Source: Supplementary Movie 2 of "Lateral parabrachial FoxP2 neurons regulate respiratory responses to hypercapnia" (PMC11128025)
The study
In male mice, the authors record and manipulate neurons of the lateral parabrachial nucleus (brainstem) that express the transcription factor FoxP2, to test their part in breathing and arousal across sleep and wake and during raised CO2.

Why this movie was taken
It is part of the single-cell recordings across sleep-wake states. FoxP2-Cre mice received a Cre-dependent virus for the calcium sensor GCaMP6s (brighter when calcium rises) and an implanted GRIN lens; freely behaving animals were imaged with a head-mounted miniature microscope at 5 frames per second. This example is from REM sleep; the same four neurons appear in Movie 1 during waking. Top right: DF/F image (grey scale), with coloured outlines and arrows for the neurons. Top left: their DF/F traces in matching colours (C0 green, C1 pink, C2 purple, C4 red), with a moving time cursor. Bottom: locomotor activity (labelled Acc x), with its own cursor. Time axes appear to be in seconds; about 55 s is covered. No spatial scale is given.

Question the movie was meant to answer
Does calcium in these individual neurons change during REM sleep, and how does it relate across cells and to body movement?

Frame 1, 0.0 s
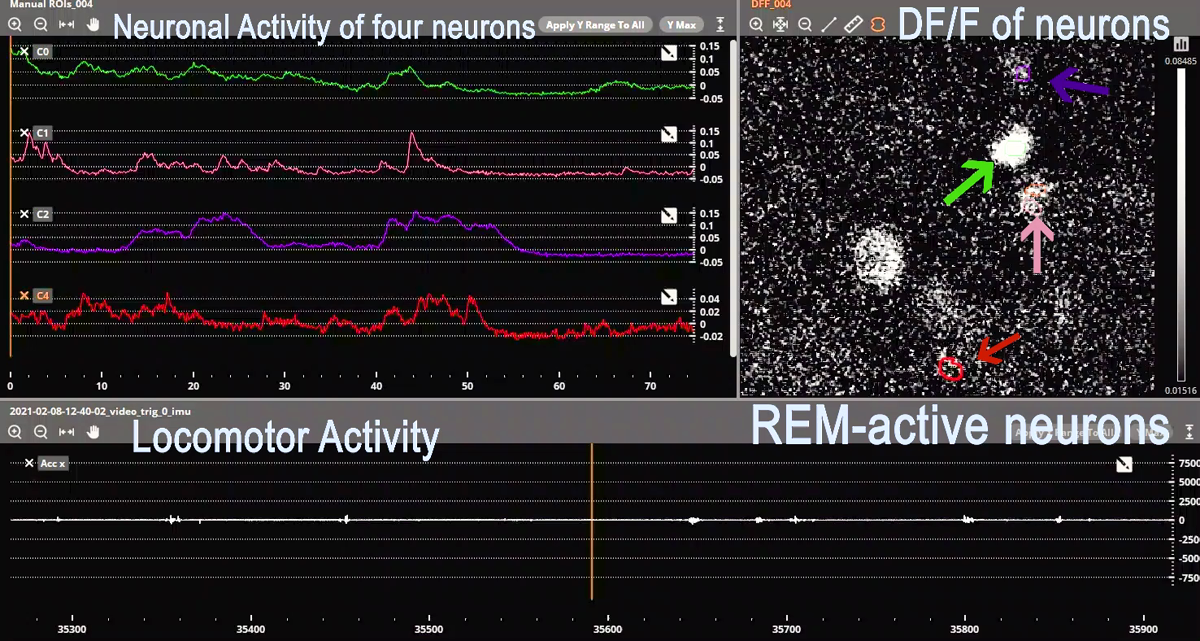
The FoxP2 neurons of the lateral parabrachial nucleus lie in a brainstem hub that receives visceral and CO2-related signals. In other work, glutamatergic FoxP2 cells of this region project to medullary respiratory groups, so they are well placed to raise ventilation [PMC6497806, PMC10317500]. When such a neuron fires, calcium enters through voltage-gated channels and GCaMP6s brightens. This indicator decays over a second or more, so it reports bouts of firing rather than single spikes or, reliably, individual breaths. REM sleep is a useful test: postural muscles are normally atonic while breathing becomes irregular, so activity here would be hard to attribute to body movement.

The mouse is still now, with a flat accelerometer trace around the cursor. Stillness fits REM but cannot identify it, since no EEG or EMG is shown; the state is the authors' scoring. The population is unevenly active. C0 is strongly elevated, near 0.13 DF/F, and its soma saturates the display. C1 is only modestly raised, while C2 and C4 sit low and barely stand out from the noise. An unselected cell body nearby is also bright. C0's high signal therefore does not require current movement, and different inputs or excitability probably set each neuron's level. The traces begin here, however, so part of this first brightness may belong to the start of the recording rather than to firing. Whether breathing drives it cannot be judged, because respiration is not displayed.

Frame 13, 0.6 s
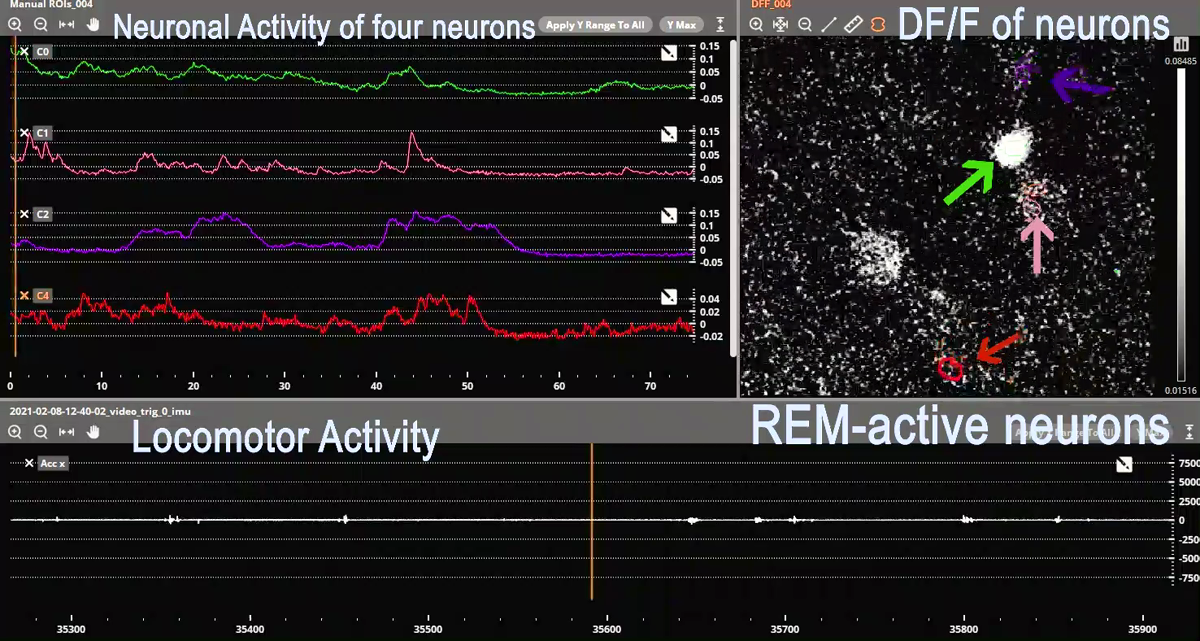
C0 holds its high signal while an unselected neighbour winds down, so these parabrachial cells are not rising and falling as one. C0's soma stays saturated, which could hide a modest change. The neighbour has already lost about a quarter of its brightness, thinning from a filled disc to a ragged patch. A smooth fall like this fits calcium being pumped out and GCaMP6s releasing it after firing has slowed, though its firing is not measured. Background speckle across the whole field also becomes sparser, and the recording has only just begun, so part of the dimming may be a settling of fluorescence at recording onset rather than that cell's own activity.

C1, C2 and C4 show no clear change beyond noise. Much of the glow beside C1 lies in an adjacent outlined region with no displayed trace, so it should not be credited to C1. The accelerometer remains flat, so neither C0's sustained signal nor the neighbour's decline accompanies detectable movement.

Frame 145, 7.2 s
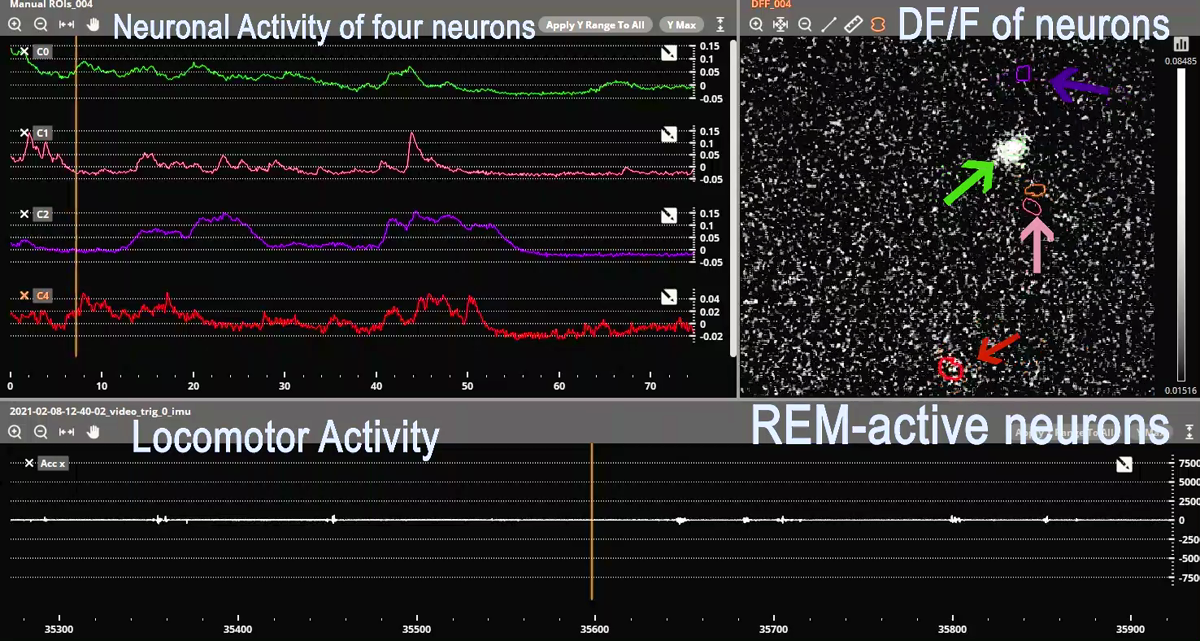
C1 fires a bout and shuts off while C0 winds down and then re-engages, so these two neighbouring FoxP2 neurons follow separate time courses. C1's trace climbs to roughly 0.13 by 2 s, peaks again near 4 s and, more weakly, near 5.2 s, and returns to baseline by about 6 s as its soma disappears into the noise. Three shrinking peaks suggest successive bursts of firing, with calcium clearance and slow GCaMP6s decay shaping each fall. C0 drops from its initial high to around 0.03 near 6 s, then recovers to about 0.06, probably because input resumed before its calcium fully cleared.

C2 flickers weakly near 1.7 s and goes quiet. C4 hovers at 0.01–0.02 for the first four seconds, dips just below its reference level near 5 s and is rising again by the end. The unselected neighbour fades smoothly, with a time constant of about 1.5 s, and does not brighten again. C1 brightens meanwhile, so this was not simply a shared brightness drop, but a fading that began with the recording need not reflect the end of firing. The accelerometer stays flat, so detectable movement does not explain these changes. Shifting synaptic drive is plausible, but its source, respiratory or otherwise, is not shown.

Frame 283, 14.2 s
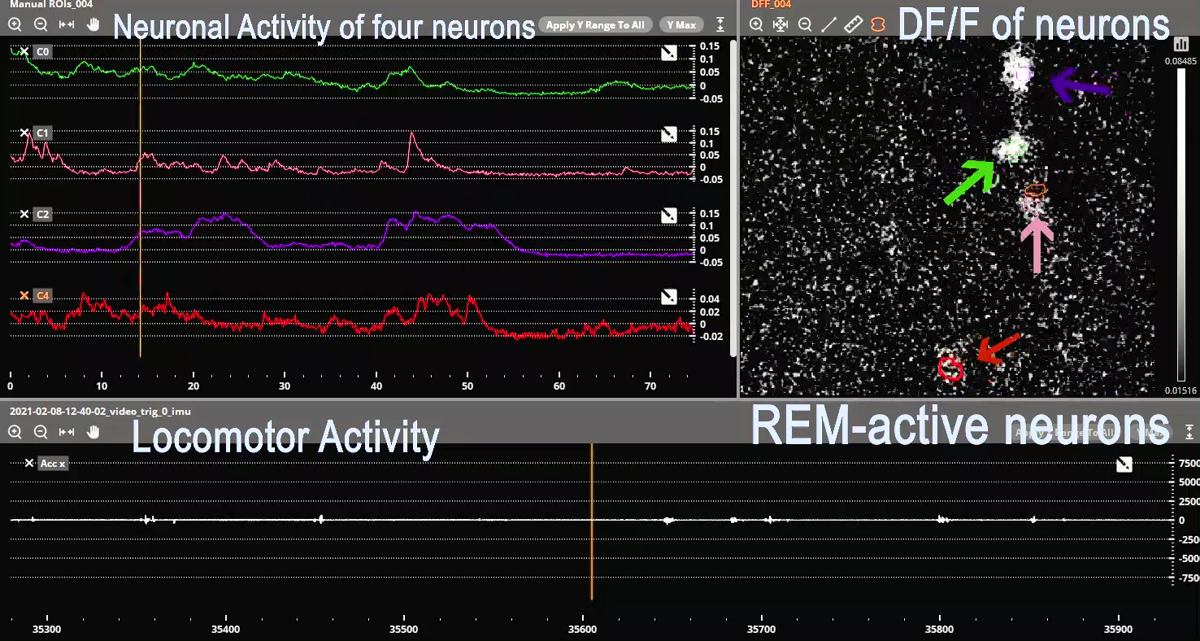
The network moves from one staggered pairing to another. C0 and C4 peak first, almost together: at about 8 s C0 reaches roughly 0.09 and saturates while C4's soma lights up, its trace reaching only about 0.04. Both then sag, C4 through a second small peak near 10 s, until C4 is close to the noise and C0 near 0.035 at about 12 s. C0 then partly recovers. C2 begins to lift from baseline just after 12 s and climbs steeply from 13 s, its soma saturating the display by about 14 s, while C1 starts a second, weaker bout near 13.7 s. So C2, previously almost silent, can be strongly engaged during the scored REM period.

Onsets this close suggest a shared excitatory drive with different thresholds. Local coupling is possible, but C2 leading C1 by about a second does not show that it drives C1. A faint strand that brightens between C2 and C0 with C2 could be a dendrite or neuropil; in one-photon imaging such out-of-focus signal could add to C0's rise. C1 lies farther off, so spill from C2 is less likely there. The accelerometer stays flat, so no detectable movement accompanies this recruitment.

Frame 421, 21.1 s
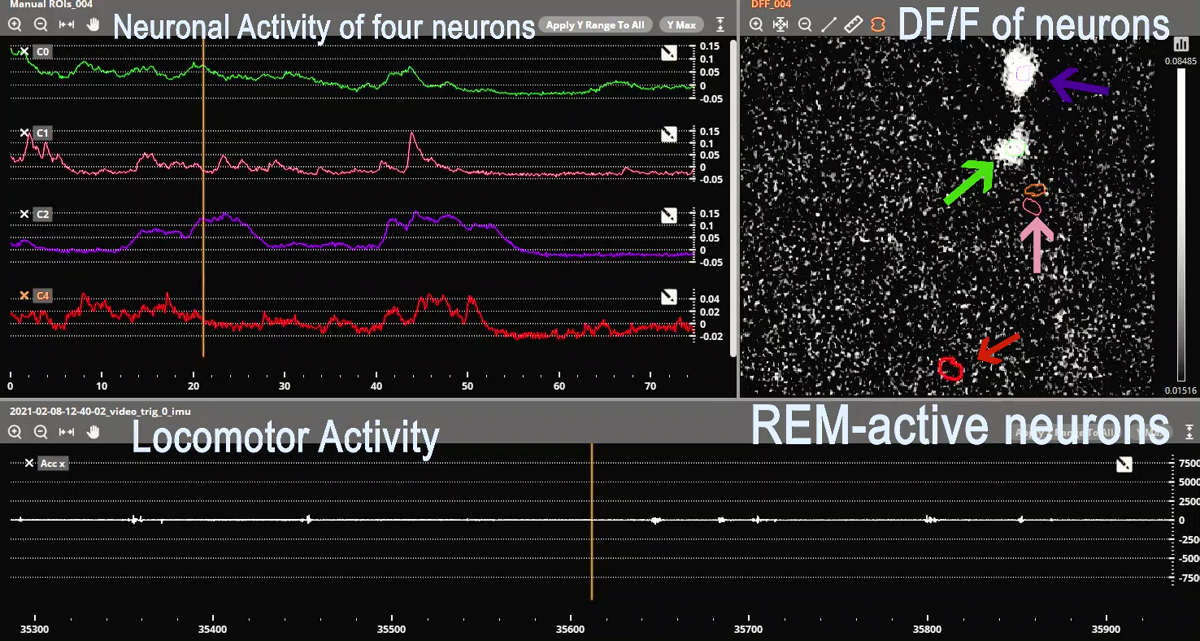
The near-joint recruitment breaks up, then C0 and C2 re-engage with little from C1 or C4. C0 and C1 both crest near 15.3 s, at roughly 0.07 and 0.05; C1's soma is lost in the noise by about 16.5 s, probably because firing stopped and calcium was cleared, apart from faint flickers near 18 and 20 s. C4 stays modestly raised from about 14.3 s, at 0.02–0.03, and peaks near 0.04 at 17.1 s before falling back. C0 fades to about 0.025 by 17.6 s while C2 shrinks but stays bright. C0 then turns up first, reaching nearly 0.05 at 19.2 s just as C2 sinks to its own low of about 0.05. Both rise steeply from there, C0 cresting near 20.1 s and C2 near 0.13 at 21 s, probably because renewed firing adds calcium before the first load has cleared.

C0 nearly disappearing while C2 remains bright, then climbing as C2 falls, argues against C0 being mere spillover from C2, although some optical mixing could exaggerate their joint rise. Shared input to C0 and C2 is plausible, with C1 and C4 receiving less of it or needing more to fire. The accelerometer stays flat, so this renewed activity accompanies no detectable movement; its relation to breathing remains unmeasured here.

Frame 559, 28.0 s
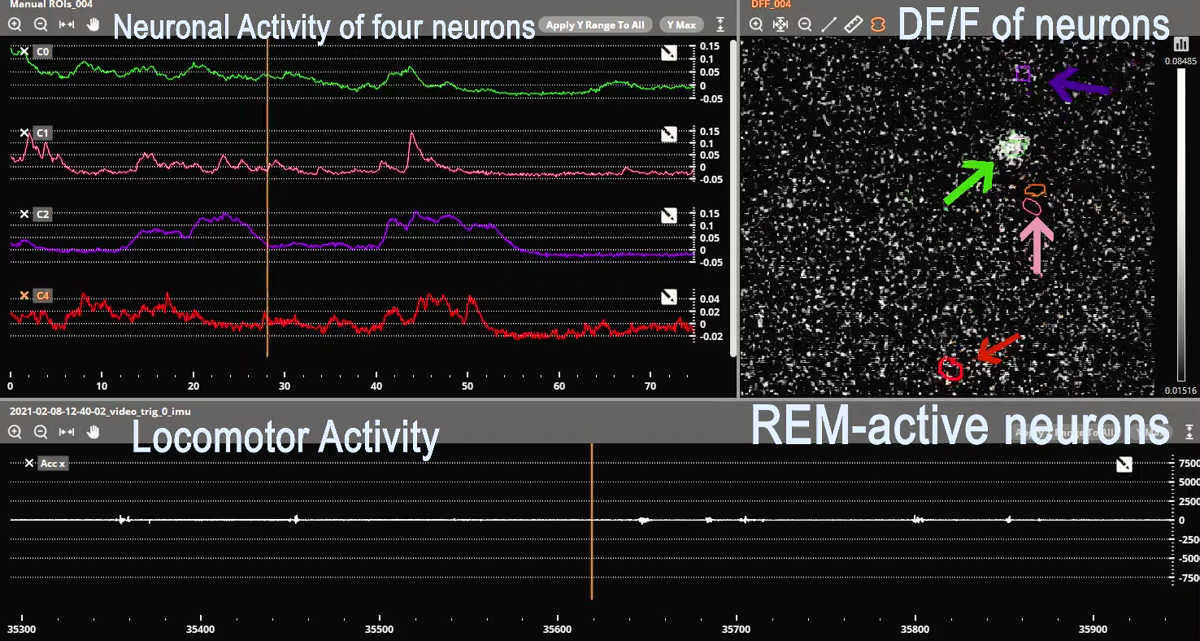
C0 and C2 uncouple: C0 drops out while C2 keeps loading calcium, then C2 shuts off as C0 recovers. C0's soma fades from about 21.3 s and is nearly lost by 23.5 s, with its trace near 0.025, even as C2's trace climbs to its peak of about 0.145 at the same moment. C2 then declines over roughly four seconds, slowly at first and steeply from about 26 s, its soma shrinking to a patch by 26.9 s and vanishing by 28 s, just as C0 modestly brightens. The slow early part suggests firing tapered off while calcium was cleared and GCaMP6s decayed.

C0 brightening with C2 dark gives stronger evidence that C0 has its own signal. Any drive they shared around 19–21 s was therefore brief, and separate inputs probably dominate afterward; the alternation alone does not show mutual inhibition.

C1 makes a short bout of about 0.04 near 23.3 s and a weaker one near 25.3 s. The glow is centred on its own soma, with the adjacent outlined region hardly changed, so these bouts are C1's own. An unselected source beyond C1 brightens faintly near 22 s. C4 stays near baseline. The accelerometer remains flat, so none of these shifts accompanies detectable movement.

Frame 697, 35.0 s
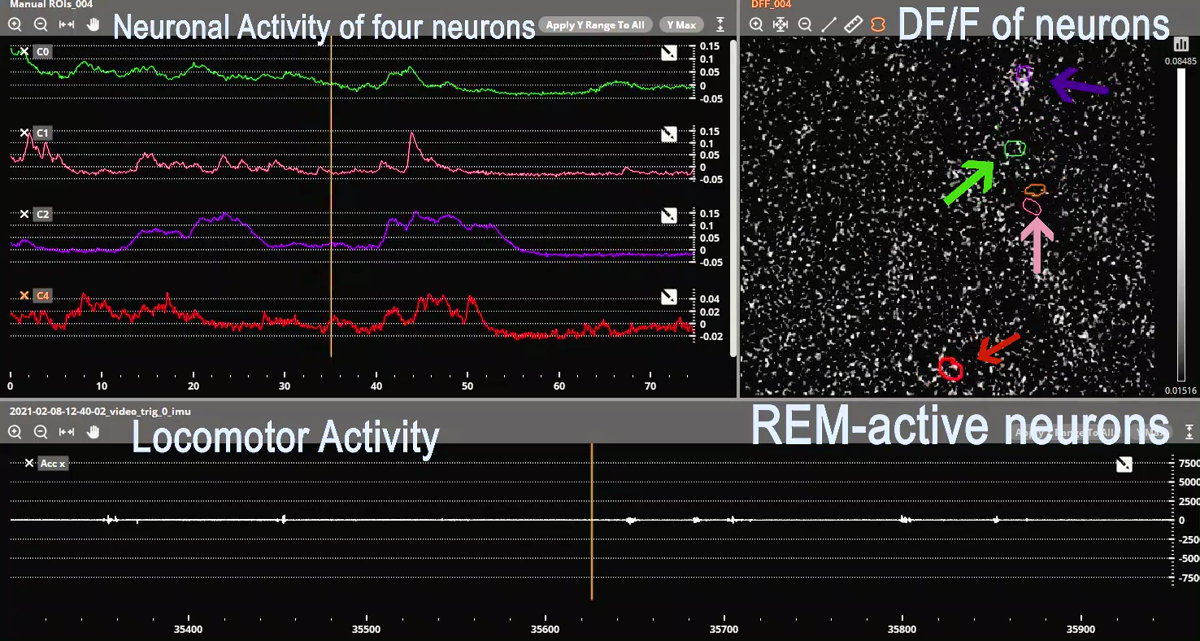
The recorded FoxP2 neurons settle into a lull as C0, the last one strongly active, winds down. C0's soma is still bright at 30.3 s after a brief dip, then thins to a faint patch by 32.6 s and is lost in the noise by 35 s, while its trace falls from about 0.045 to near 0.01. A decline over several seconds is slower than GCaMP6s decay alone would usually give, so C0's firing probably tapered rather than stopping abruptly.

C2 stays low, with only faint glimmers around its soma near 31 and 35 s. C1 shows a small blip near 29 s, and C4 makes no clear bout. An unselected source close to C4 brightens for about a second near 31 s, probably another FoxP2 cell, so brief activity still occurs outside the traced four. Because DF/F reports changes from a reference level, these cells may still be firing slowly. The accelerometer remains flat, so if REM scoring holds throughout, REM does not keep these neurons continuously elevated. Excitatory input has probably waned; whether breathing changed is not shown.

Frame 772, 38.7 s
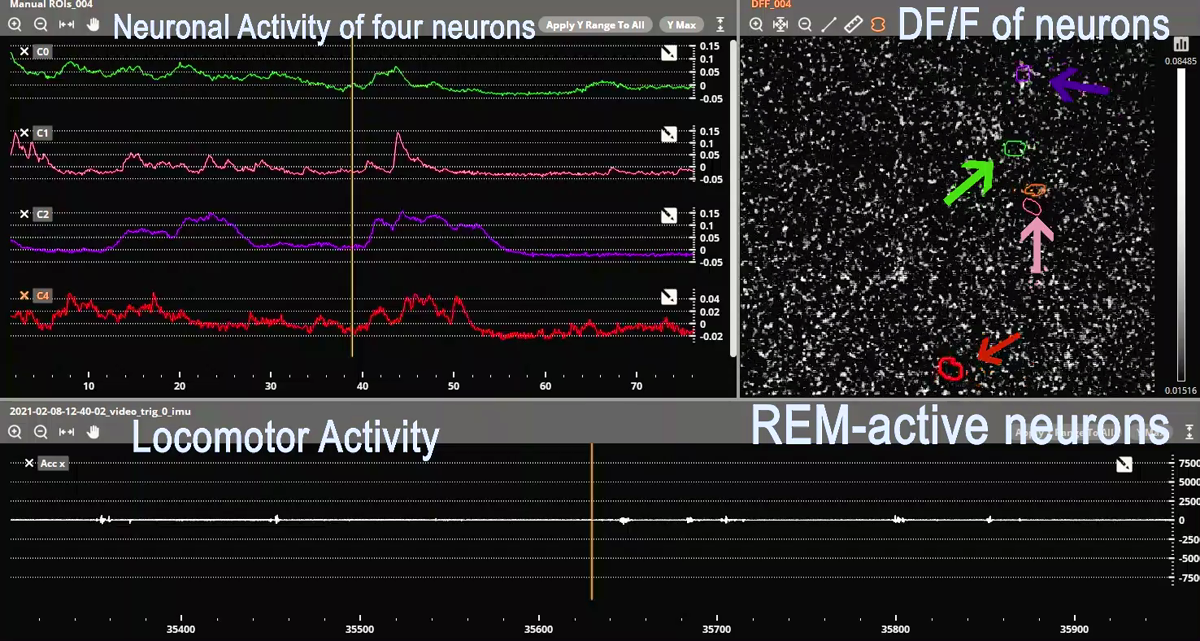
The four FoxP2 neurons stay in their lull, with no strong new bout in any of them. C2 still gives a faint glimmer at its soma until about 36.4 s, then sinks into the noise, probably because its last weak firing stopped and the remaining calcium was cleared. C0's soma stays dark; its trace dips to just under −0.02 near 37.8 s and returns to about zero, too small a change to call firing. C1 is flat, and C4 makes a tiny blip of about 0.01 near 35.4 s before drifting just below its reference level.

The quiet is not complete: a diffuse patch beside C0, outside its outline, brightens from about 35.3 s and keeps flickering, so another cell or some neuropil becomes active while C0 is dark. Still, for several seconds all four traced cells are near baseline together, unlike the earlier alternation. The accelerometer is as flat as during their strong bouts, so immobility alone does not set their activity. One guess is that a shared drive comes and goes within REM, perhaps between its phasic and tonic periods, but without EEG, EMG or breathing records the movie cannot test that.

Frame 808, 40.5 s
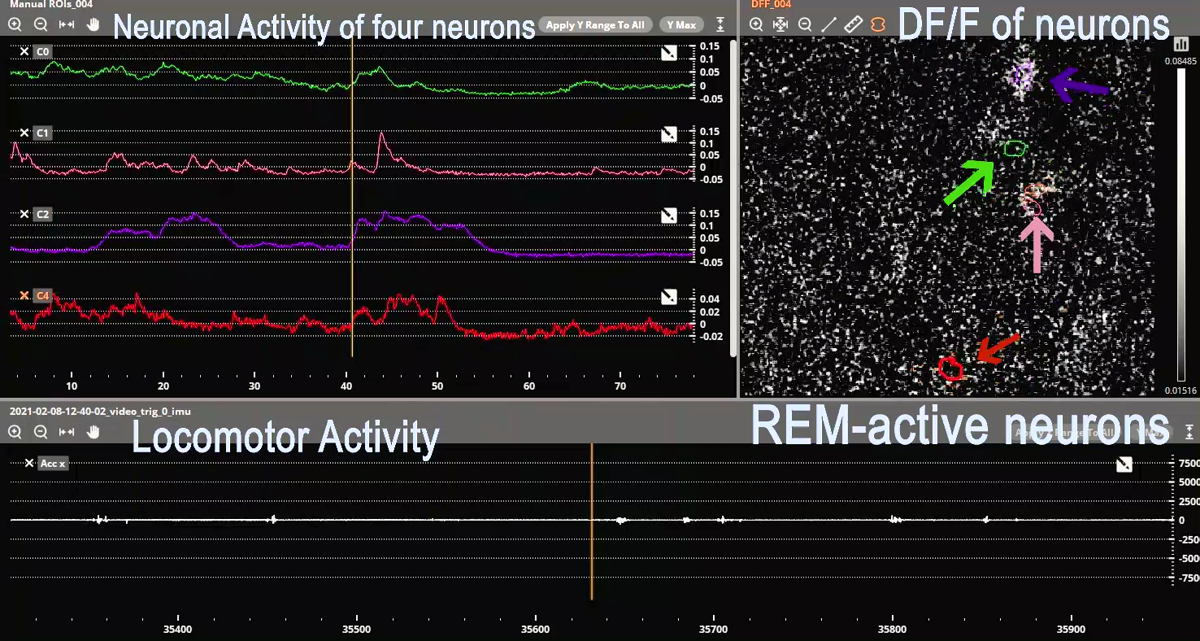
The lull ends as C2 and C1 start new bouts almost together, reviving the pairing seen near 13 s but with a tighter onset. C2's soma has only a faint glow at 40.2 s and is clearly bright by 40.5 s, as its trace turns sharply upward. C1's small rise appears in the same step, though much of the glow again lies over the adjacent outlined region. A jump this fast fits renewed spiking that opens voltage-gated calcium channels. At this frame rate and with GCaMP6s's rise time, the movie cannot say which cell fired first.

C0 and C4 show no distinct somatic brightening yet, so this is not a uniform rise in fluorescence. A diffuse patch next to C0 strengthens, but it lies outside C0's outline and flickered before C2 brightened; it may be neuropil or an out-of-focus cell.

A returning common input that reaches C1 and C2 first is plausible. The accelerometer remains flat, so no detectable movement accompanies the onset.

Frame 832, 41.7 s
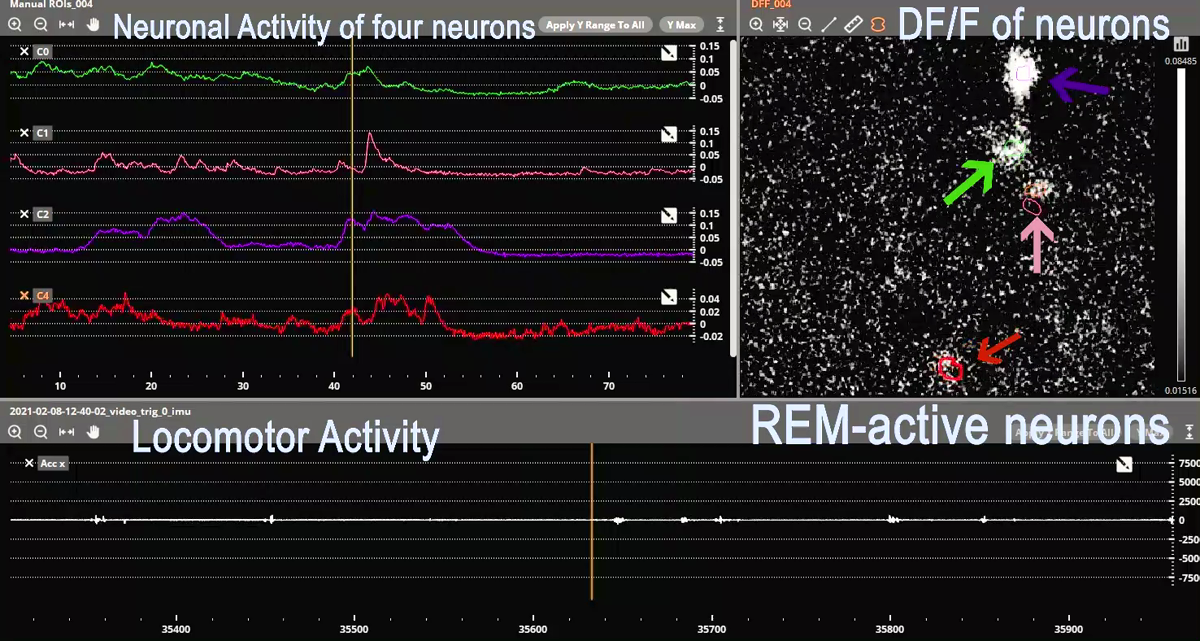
C2 fires strongly and C0 joins within about half a second, while C1 drops out almost at once, so the pairing shifts from C2 with C1 to C2 with C0. C2's soma saturates the display by 40.9 s and its trace nears 0.12, a rise that fits a dense train of spikes loading calcium faster than it is cleared. C0's outline starts to fill at 40.9 s, is plainly bright by 41.1–41.2 s and then holds, with its trace near 0.04.

The strand between C2 and C0 reappears with C2, so some of C0's rise may be out-of-focus light from a process or neuropil, although C0 has brightened earlier with C2 dark. C1's outline is dark by 41.1 s while the adjacent region stays bright, which shows that this glow is a separate source and that C1's own bout was only a blip.

C4 joins weakly from about 40.8 s, its trace rising to about 0.02 and its soma glowing faintly above its level in the lull. All four cells thus start up within roughly a second, though by very different amounts, which fits a common drive with different thresholds. The accelerometer stays flat.

